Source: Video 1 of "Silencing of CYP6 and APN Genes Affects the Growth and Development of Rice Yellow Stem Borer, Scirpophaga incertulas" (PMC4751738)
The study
The authors feed rice stem borer larvae on cut rice stems (variety TN1) injected with short double-stranded RNAs (dsRNAs) designed against two genes, CYP6 and APN, of the yellow stem borer (Scirpophaga incertulas). To check specificity, they run the same cut-stem assay on another species, the pink stem borer (PSB, Sesamia inferens), with control and dsRNA-treated stems examined 6, 12 and 15 days after treatment.

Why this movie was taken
It belongs to the specificity test and shows the control condition. The handwritten label reads "PSB 15th day CONTROL". One larva is seen in a rice stem that has been cut open, in a single circular magnified view. There is no gene-specific dsRNA; in the main assay, controls received dsRNA buffer only, and the PSB assay is said to follow it. No fluorescent marker is shown; colours are natural. A ruler with numbered marks lies below the stem (units not printed; the paper mentions a centimetre scale). The frame interval is not stated and no clock is printed.

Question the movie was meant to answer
What are the appearance and behaviour of a control PSB larva in the stem at day 15, for comparison with dsRNA-fed larvae?

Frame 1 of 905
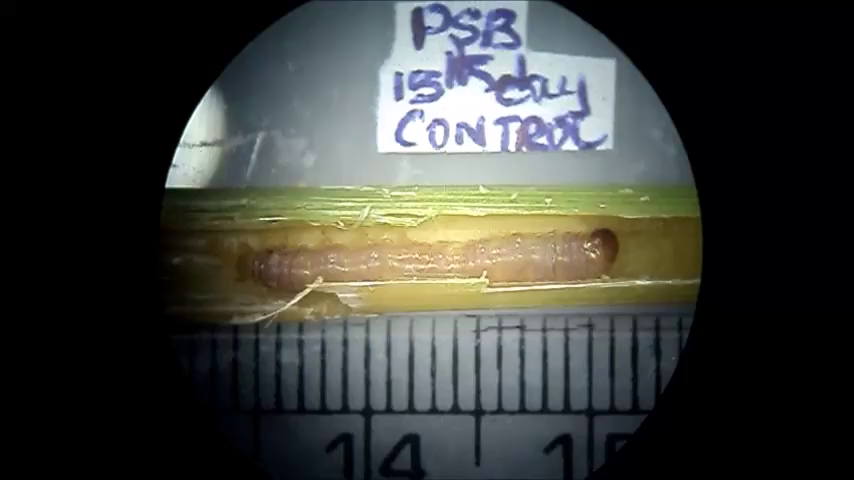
A pink stem borer caterpillar lies in the hollow of a split rice stem, which is both its food and its shelter. Its hard, dark head capsule carries the mandibles that cut stem tissue. The soft body behind it works as a hydrostatic skeleton: segmental muscles squeeze the haemolymph and gut inside a flexible cuticle, and waves of contraction normally drive crawling and boring. Swallowed tissue reaches the midgut, where, in lepidopterans generally, aminopeptidase N (APN) helps digest protein and CYP6 enzymes detoxify plant compounds. The dsRNAs tested in this study were designed against the yellow stem borer's versions of these genes, so this species tests whether they harm a non-target. This animal, given no gene-specific dsRNA, sets the baseline.

At day 15 the larva looks well grown and intact. It spans about 17 ruler divisions, roughly 1.7 cm if these are millimetres, and its pinkish body is plump, glossy and clearly segmented, without obvious shrinkage or blackening. The cuticle therefore seems well filled with fluid. Ragged, browned stem tissue near its tail end is probably feeding damage, although cutting the stem open could also have torn it. One still cannot show whether the larva is moving or feeding.

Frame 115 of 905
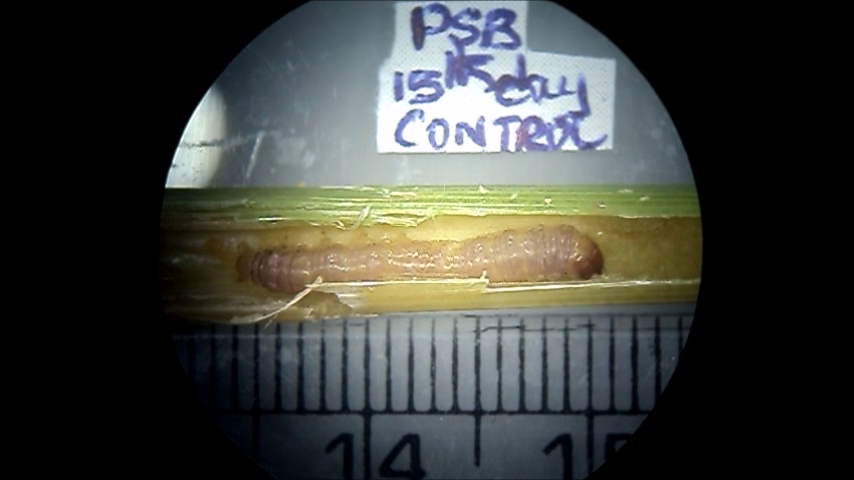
The control larva is alive and moving its front end, which settles what the first still could not show. It swings its head across the tunnel toward the green stem wall, then brings it back, straightens, and finally tucks it down against the opposite cut edge. The middle and tail segments stay almost in place, so this is probing or readjustment rather than crawling. The hind body probably serves as an anchor, perhaps gripped by prolegs hidden from view.

The sideways bends probably come from longitudinal muscles of the thorax and neck contracting more on one side. In the final tuck, the head draws back by somewhat less than one ruler division and the front segments bunch and bulge. This fits a fluid-filled body that widens as it shortens.

The larva may be searching for a feeding site or reacting to light and exposure; biting is not resolved. Its neuromuscular control evidently still works at day 15.

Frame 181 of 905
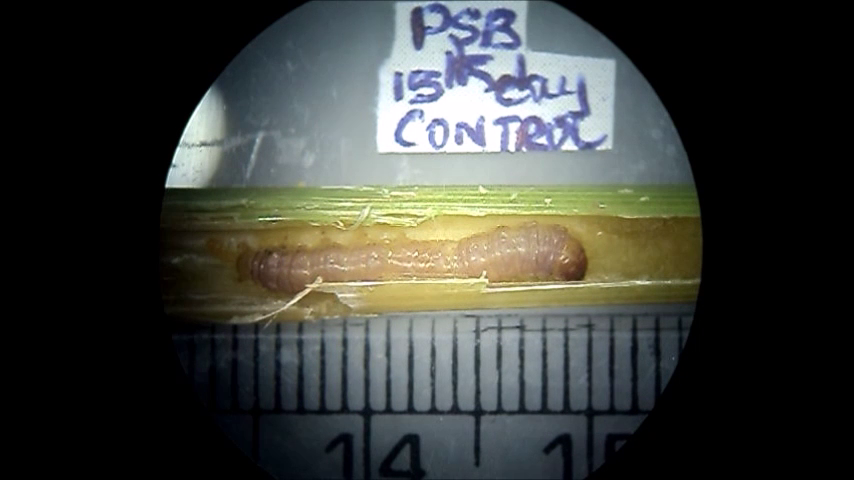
The larva pulls its front end in further, then holds it there. Early in the interval the head withdraws by about another seven-tenths of a ruler division and tucks against the cut stem edge. After that it barely moves. The thoracic and first abdominal segments pack together and arch toward the green wall, while the middle and tail stay put. Longitudinal muscles have probably shortened these segments together, and the nearly incompressible haemolymph pushes the soft cuticle outward.

Staying bunched suggests sustained muscle tone rather than a passing twitch, and wedging the body across the tunnel could brace the head against the stem. In other caterpillars a forward crawling wave starts at the tail, so the still hind body argues against a forward step. The larva may be sheltering from light and exposure or pressing its mouthparts to the tissue, but no chewing is visible. The pause alone does not indicate weakness.

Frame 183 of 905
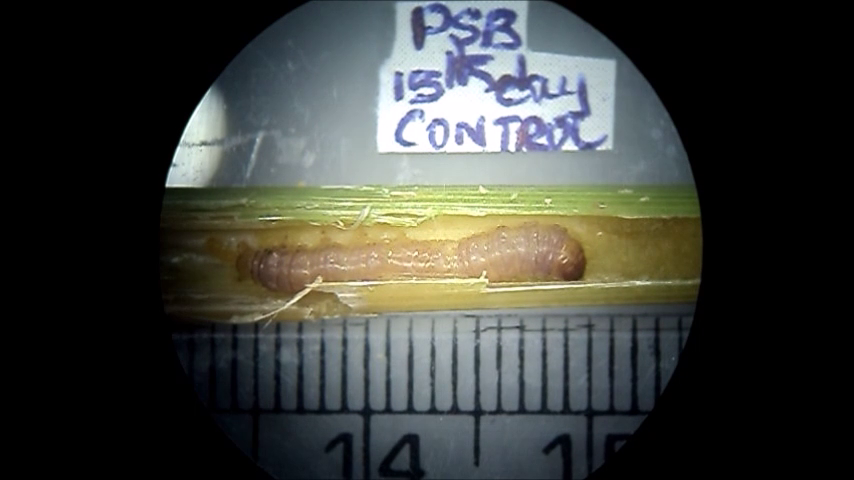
The larva holds its bunched posture across these two frames, with the head still tucked against the cut stem edge and the front segments still packed together. The head end may sit very slightly further back, by about a tenth of a ruler division, but that is too small to count as a new contraction. The middle and tail segments keep their place against the stem, and no wave of shortening enters from the rear.

Because so little of the movie has passed, this stillness adds no real evidence for sustained muscle tone or against feeding. It shows only that the larva has neither relaxed nor begun a crawling step at this moment.

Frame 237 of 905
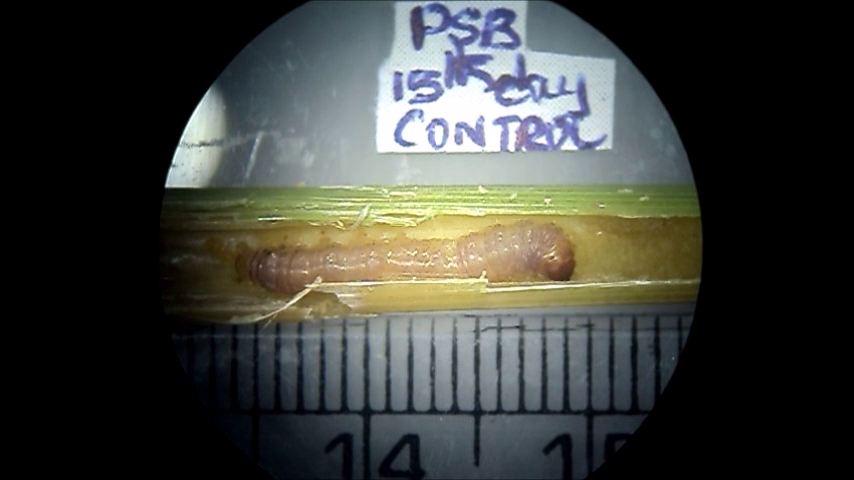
The larva keeps its front end bunched for most of this interval, then curls it more tightly at the end. Early on, the head dips back by roughly a fifth of a ruler division and returns, then stays nearly still. Late in the interval it pulls back by about four-tenths of a division and turns inward against the cut stem edge. The thoracic folds now fan around the head, crowded on the inner side of the bend and spread on the side toward the green wall. That asymmetry points to longitudinal muscles shortening mainly on the inner side, rather than all around the body.

The long hold before this curl gives modest support to the earlier idea of sustained muscle tone. The middle and tail segments still stay put, so the larva is repositioning its head, not crawling. It may be withdrawing from light or pressing its mouthparts to the stem; small head movements could accompany feeding, but neither biting nor tissue removal is visible.

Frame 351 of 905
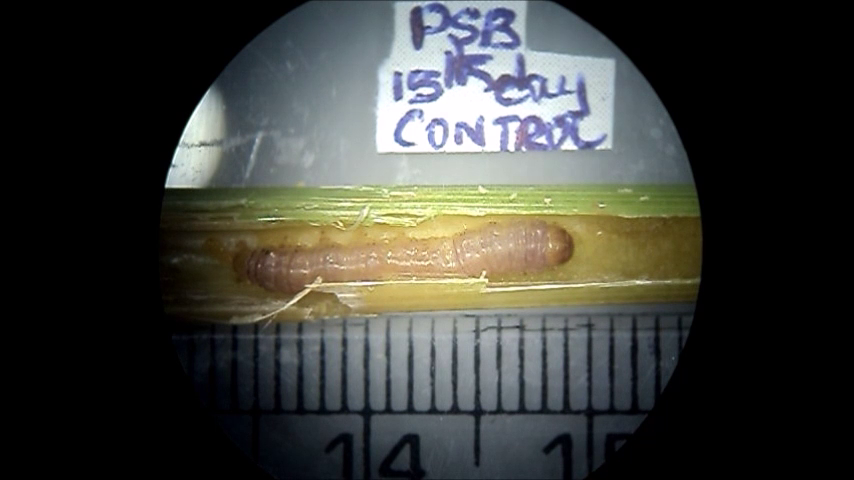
The larva first deepens its curl, then releases it and swings its head back into line with the tunnel. As the bend tightens, the head is drawn under the thorax until the face turns into view, with a darker lower edge that is probably the mouthparts. The front end then opens quickly and the head reaches forward by just under one ruler division, before drawing back about half a division as it swings toward the green wall.

The folds that fanned around the bend are now nearly parallel rings. That fits longitudinal muscles on the inner side relaxing while those on the opposite side pull, with haemolymph pressure helping the body re-extend. The front stays plump and fairly short, so this is mostly unbending rather than full elongation.

The middle and tail hardly shift, so the larva is still not crawling. The reversible curl argues against a fixed, weakened posture and suggests renewed probing or readjustment; biting remains unresolved.

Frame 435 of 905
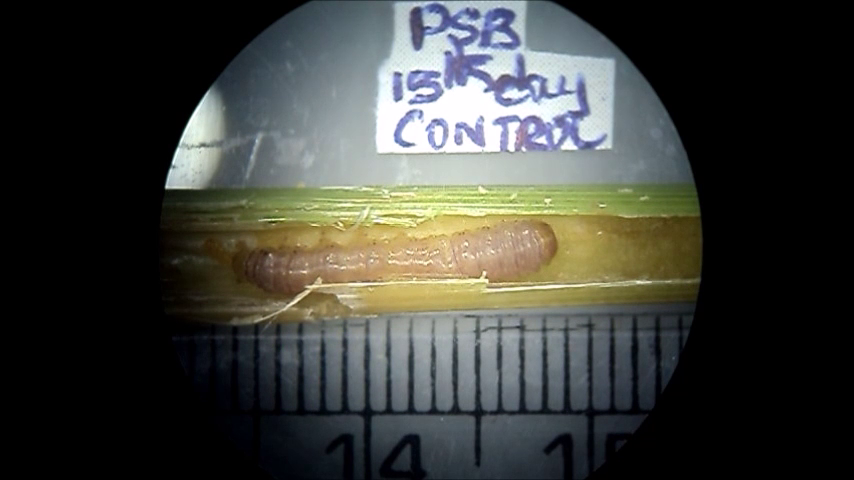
The larva pushes its head out along the tunnel, briefly holds it there, then pulls it back and tucks it under the thorax. The reach is about eight-tenths of a ruler division; the later withdrawal is about one and a half divisions, leaving the front end shorter than at the start. Contracting body-wall muscles probably raise haemolymph pressure to drive the reach while neck and thoracic longitudinal muscles relax; their renewed contraction would then draw the head in and crowd the thoracic folds.

As the larva reaches, a darker head capsule emerges beyond an amber collar, probably the hardened prothoracic shield, so part of the amber tip called "head" earlier was probably this shield. The middle and tail segments barely shift and no crawling wave passes forward, so this is another probe and retreat from an anchored hind body. It could be searching for food or avoiding exposure; no bite or tissue loss is visible.

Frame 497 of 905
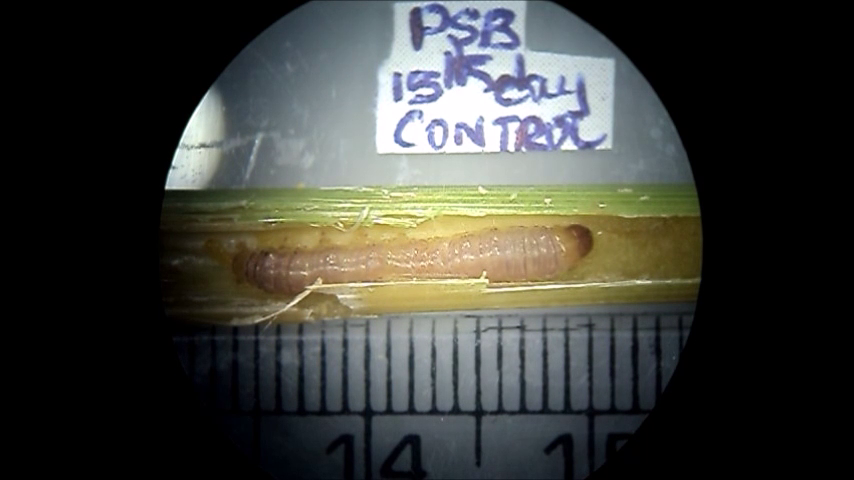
The larva keeps its head tucked for about half of this interval, then pushes it back out along the tunnel. The head emerges first toward the green wall and then straightens partly as the front segments extend, ending about one and a half ruler divisions ahead of where it began. This roughly recovers the last withdrawal. The dark head capsule and the paler amber shield behind it are again distinct, supporting the earlier reading of the amber tip as prothoracic shield.

The front body becomes longer and slimmer, and the crease behind its bulge smooths out late. That fits neck and thoracic longitudinal muscles relaxing while body-wall tension and haemolymph pressure push the head outward; asymmetric muscle pull probably aims it toward the wall first. The tail stays in place and no crawling wave starts there, so the lengthening comes from unbunching, not a step. Repeated tuck-and-reach cycles show that this control's motor control remains flexible. Searching or reacting to exposure both remain possible, and no bite is visible.

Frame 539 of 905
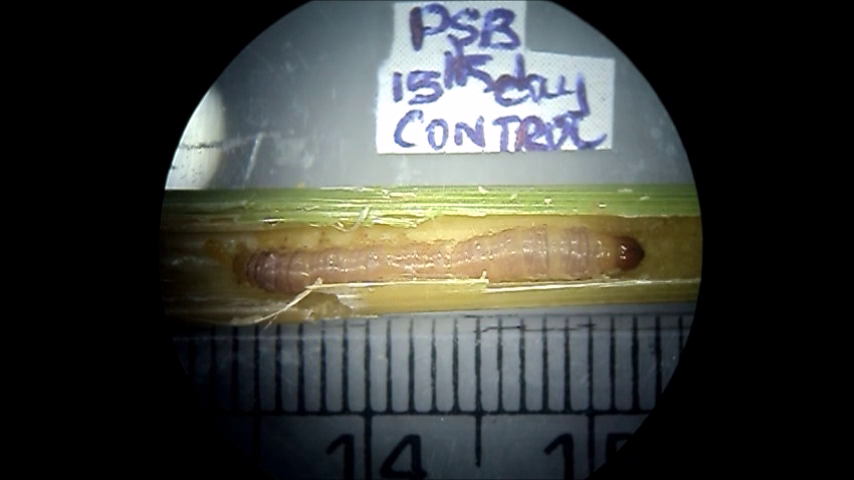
The larva now stretches its front body well beyond the partial recovery seen last time. The head swings away from the green wall into line with the tunnel and advances a little over two ruler divisions, slowly at first, fastest midway. The tail holds its place, so overall length rises from about 16 to 18 divisions, exceeding the first-frame estimate of 17.

The thorax tapers as its crowded folds separate, and paler cuticle shows between segments, probably flexible intersegmental membrane unfolding. Relaxing longitudinal muscles would allow this, while circumferential tension and haemolymph pressure drive the head forward. The middle body also looks slightly slimmer, so fluid may be shifting forward, though stretching alone could thin it.

This is still a reach from an anchored rear: a crawling step would need the hind body to follow. The clear tunnel ahead makes exploration plausible, but escape from exposure would look similar; biting is not visible.

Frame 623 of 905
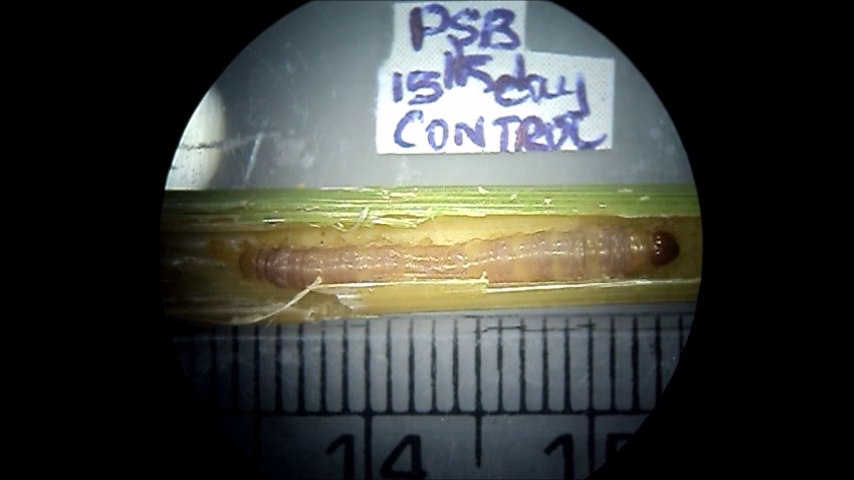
The larva takes its first crawling step. It begins as a reach: the head gains about 1.2 ruler divisions while the tail is almost fixed. A wave of forward movement then starts at the tail around frame 570, crosses the hind segments by about 590 and the mid-body by about 605, and reaches the thorax and head by about 620. Each region surges once and then holds its new place. The tail ends only about 0.4 division forward and the hind and middle segments 0.5 to 0.8, so the step is small but complete.

While the wave is in the hind and middle body, the front slides back as a block by roughly half a division. A contraction between the two probably draws on both ends, pulling the rear forward and the front back. The head then pushes out by about one division as the wave arrives, finishing 1.5 ahead of where it began, and body length rises from about 18 to 19.5 divisions. Neck and thoracic longitudinal muscles probably relax as haemolymph pressure extends the front.

Tail-to-head waves are the usual caterpillar crawl, with prolegs releasing and regripping in turn (PMC5210696, PMC12015574); the prolegs are hidden here. Exploration and escape both fit, and no biting is visible.

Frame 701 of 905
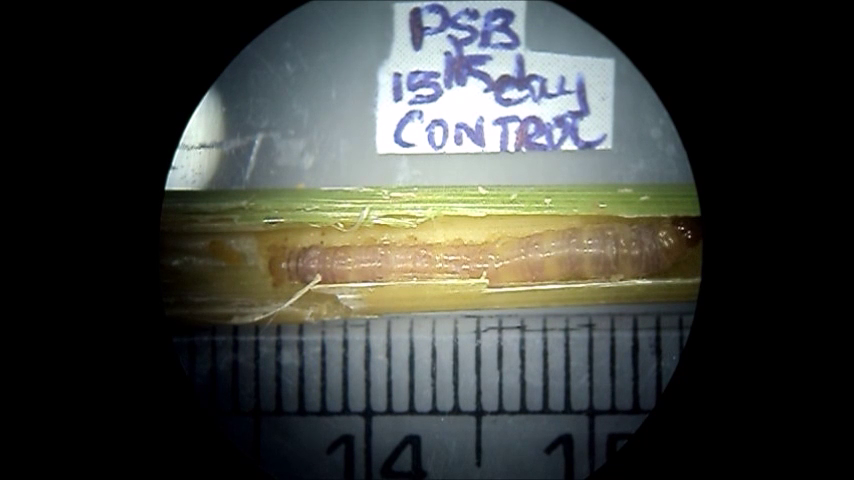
The larva takes a second and longer step, again as a wave from tail to head. The head first gains about half a ruler division. Around frame 645 the tail lets go and slides forward about 1.3 divisions within some 12 frames, leaving bare tunnel floor behind it. The surge passes through the mid-body near frame 668 and the thorax near 690, where the front segments move 1.3 to 1.9 divisions. Most of the body ends roughly 0.7 to 1.4 divisions ahead, so the whole animal has moved, not just stretched.

The order supports the crawling gait of the previous step: longitudinal muscles probably shorten one region after another while the prolegs there release and grip again farther forward, with haemolymph displaced ahead of the wave. The tail now travels about three times as far as before.

While the wave crosses the hind and middle body, the front again slips back about 0.4 division, then recovers as the wave reaches it. The head finally bends toward the green wall until its tip leaves the view. Control larvae can thus still coordinate the whole body at day 15. Exploration or escape both fit; no biting is visible.

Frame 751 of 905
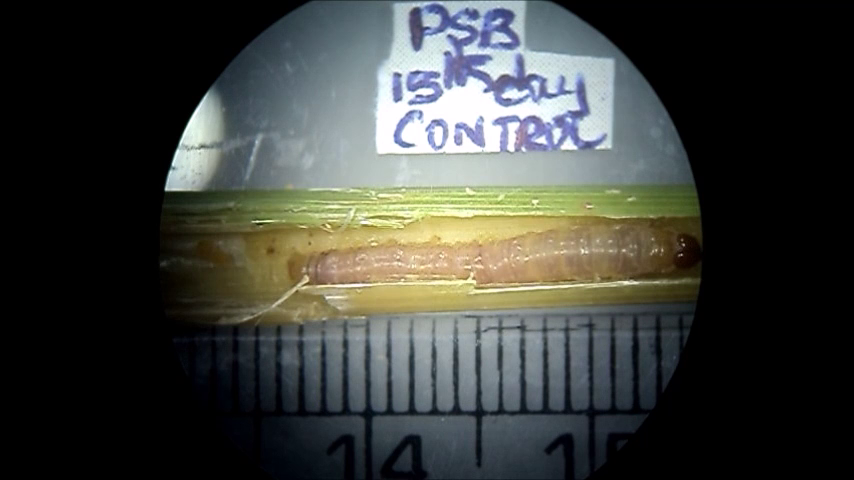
The larva starts a third step before pausing from the last. Its head swings away from the green wall toward the cut edge and presses forward until most of it leaves view. Around frame 719 the tail moves about 1.1 ruler divisions in a quick burst, then about a third more. The wave crosses the hind segments and has reached only the mid-body by the end of the interval, so this step is still under way. The tail's release comes about 72 frames after the previous one, which itself came about 72 after the first, so crawling has a regular rhythm.

As before, the front slides back as a block, by about 0.4 division, while the wave is behind it. The mid-body's contracting muscles probably pull both ends toward it, with prolegs releasing and regripping as the wave passes.

In the last few frames the stem itself slips back about half a division and carries the larva with it, so against the stem the tail gained about 1.5 divisions, but against the ruler only about one. Handling seems likelier than larval thrust. The head capsule reappears fully, partly through this slip and partly through the front's own backward slide: the body now spans about 18.5 divisions. No biting is visible.

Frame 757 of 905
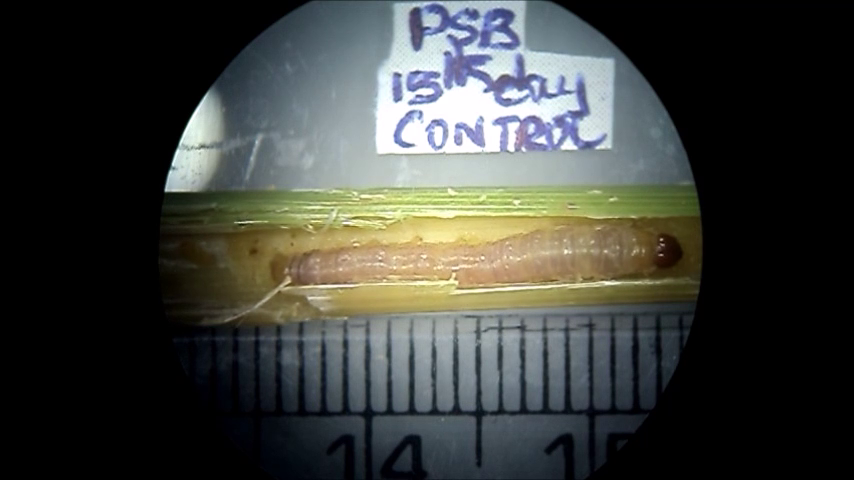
The larva keeps crawling while its stem is slid backward beneath it. Torn fibres, tunnel specks and tail all shift back together by about eight-tenths of a ruler division, while the ruler and label stay put, so the apparent retreat is not the animal's own. Against the stem, the segments just ahead of the narrow mid-body move forward by about half a division, farther than those closer to the head. This is the third step's wave entering the front half of the body.

The tail and hind segments have already finished their part and hold their new place, probably gripped by the prolegs. The head has not yet been reached and stays within a tenth of a division of its place on the stem, so the front segments are being pushed together between a still head and an advancing middle.

Body length stays near 18.5 divisions. Someone is probably sliding the stem to bring the head back into view. The wave continues without a visible flinch or curl, but the interval is too short to judge sensitivity.

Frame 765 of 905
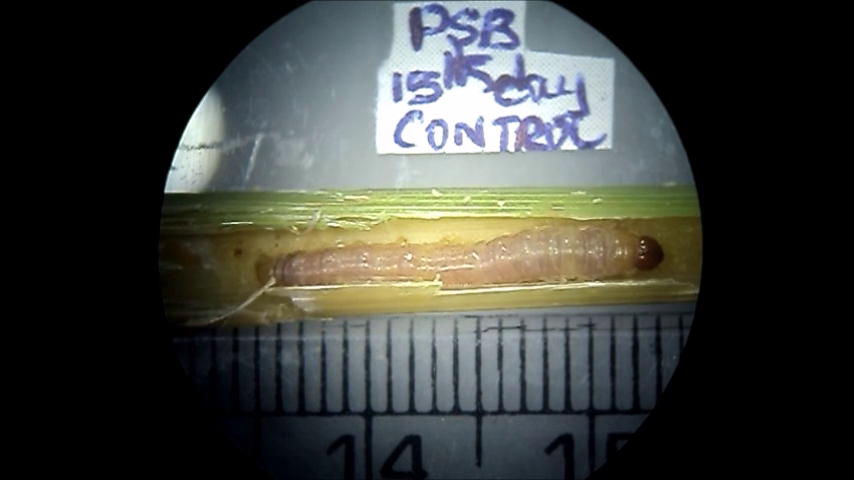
The larva's third step continues forward through its front half while the stem is still being drawn back. Stem, torn fibre, specks and tail shift together by about seven-tenths of a ruler division against a fixed ruler. Within the stem, the segments behind the thorax advance by about a third of a division, while those nearer the head have scarcely moved and the head slips back perhaps a tenth. The folds between them therefore crowd together.

The active zone lies farther forward than in the previous frames, as expected of a wave of muscle shortening passing from one segment to the next. Behind it, the mid-body is stretched and narrow again and holds its place, probably with its prolegs regripped.

Body length is about 18.3 divisions. The steady slide fits handling of the stem. The larva shows no flinch, though such a short interval says little about its responsiveness.

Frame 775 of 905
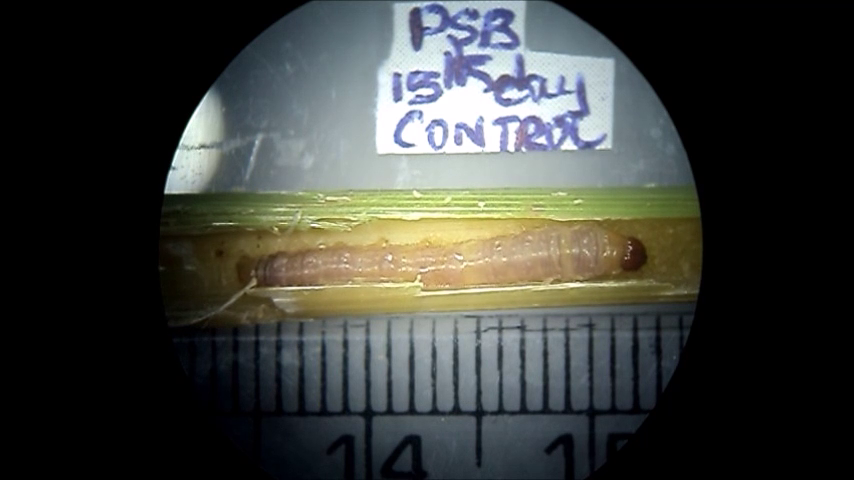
The third step's wave now sweeps through the larva's thorax and first abdominal segments. Against the stem these segments advance by about 0.5 to 0.9 of a ruler division, mostly within a few frames, while the tail, hind segments and mid-body do not move. The fullest part of the body shifts toward the head, the segments behind it become slimmer, and a deeper crease forms across the front as its folds close up behind the head.

This is the front end of the step that began at the tail. Longitudinal muscles of the front segments probably shorten in turn, with haemolymph displaced forward. The head capsule itself scarcely moves along the tunnel, unlike in the two earlier steps, where it pushed out by about a division as the wave arrived. Body length therefore falls slightly, to about 18.2 divisions.

The stem still carries the whole animal backward by nearly nine-tenths of a division, which masks this advance against the ruler. No biting is visible.

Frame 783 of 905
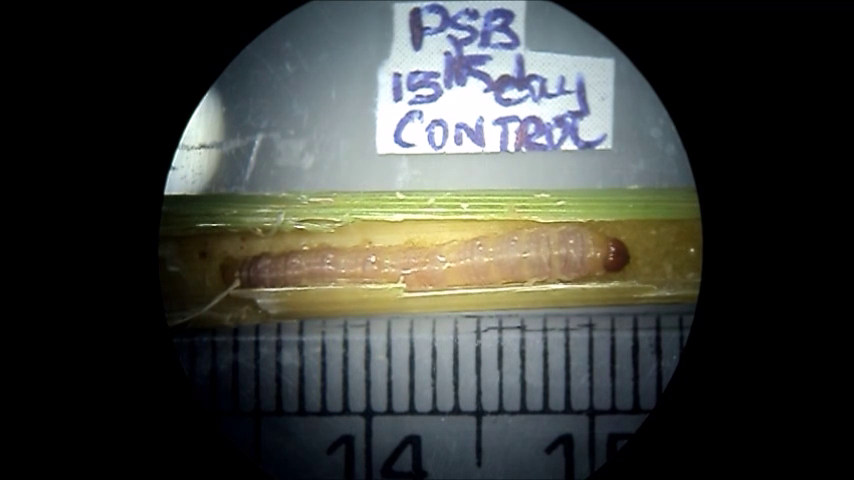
The larva completes its third step: the wave's last trace moves the foremost body segments forward by another 0.2 to 0.3 of a ruler division against the stem, then dies out behind the head by about frame 781. The head capsule keeps its place, so the step ends with front folds crowded behind it rather than with a reach. The tail, mid-body and most of the front are already still.

From the tail's release to this point the wave took about 60 frames, slightly longer than the earlier ones. The plump thorax and deep crease are what it leaves behind, probably held by resting muscle tone and haemolymph pressure, with the prolegs gripping. Body length is about 18.2 divisions.

Meanwhile the stem slides back about three-quarters of a division, with a brief quicker pull near the end, which fits intermittent pulling by hand. This brings no visible flinch, and no biting is visible.

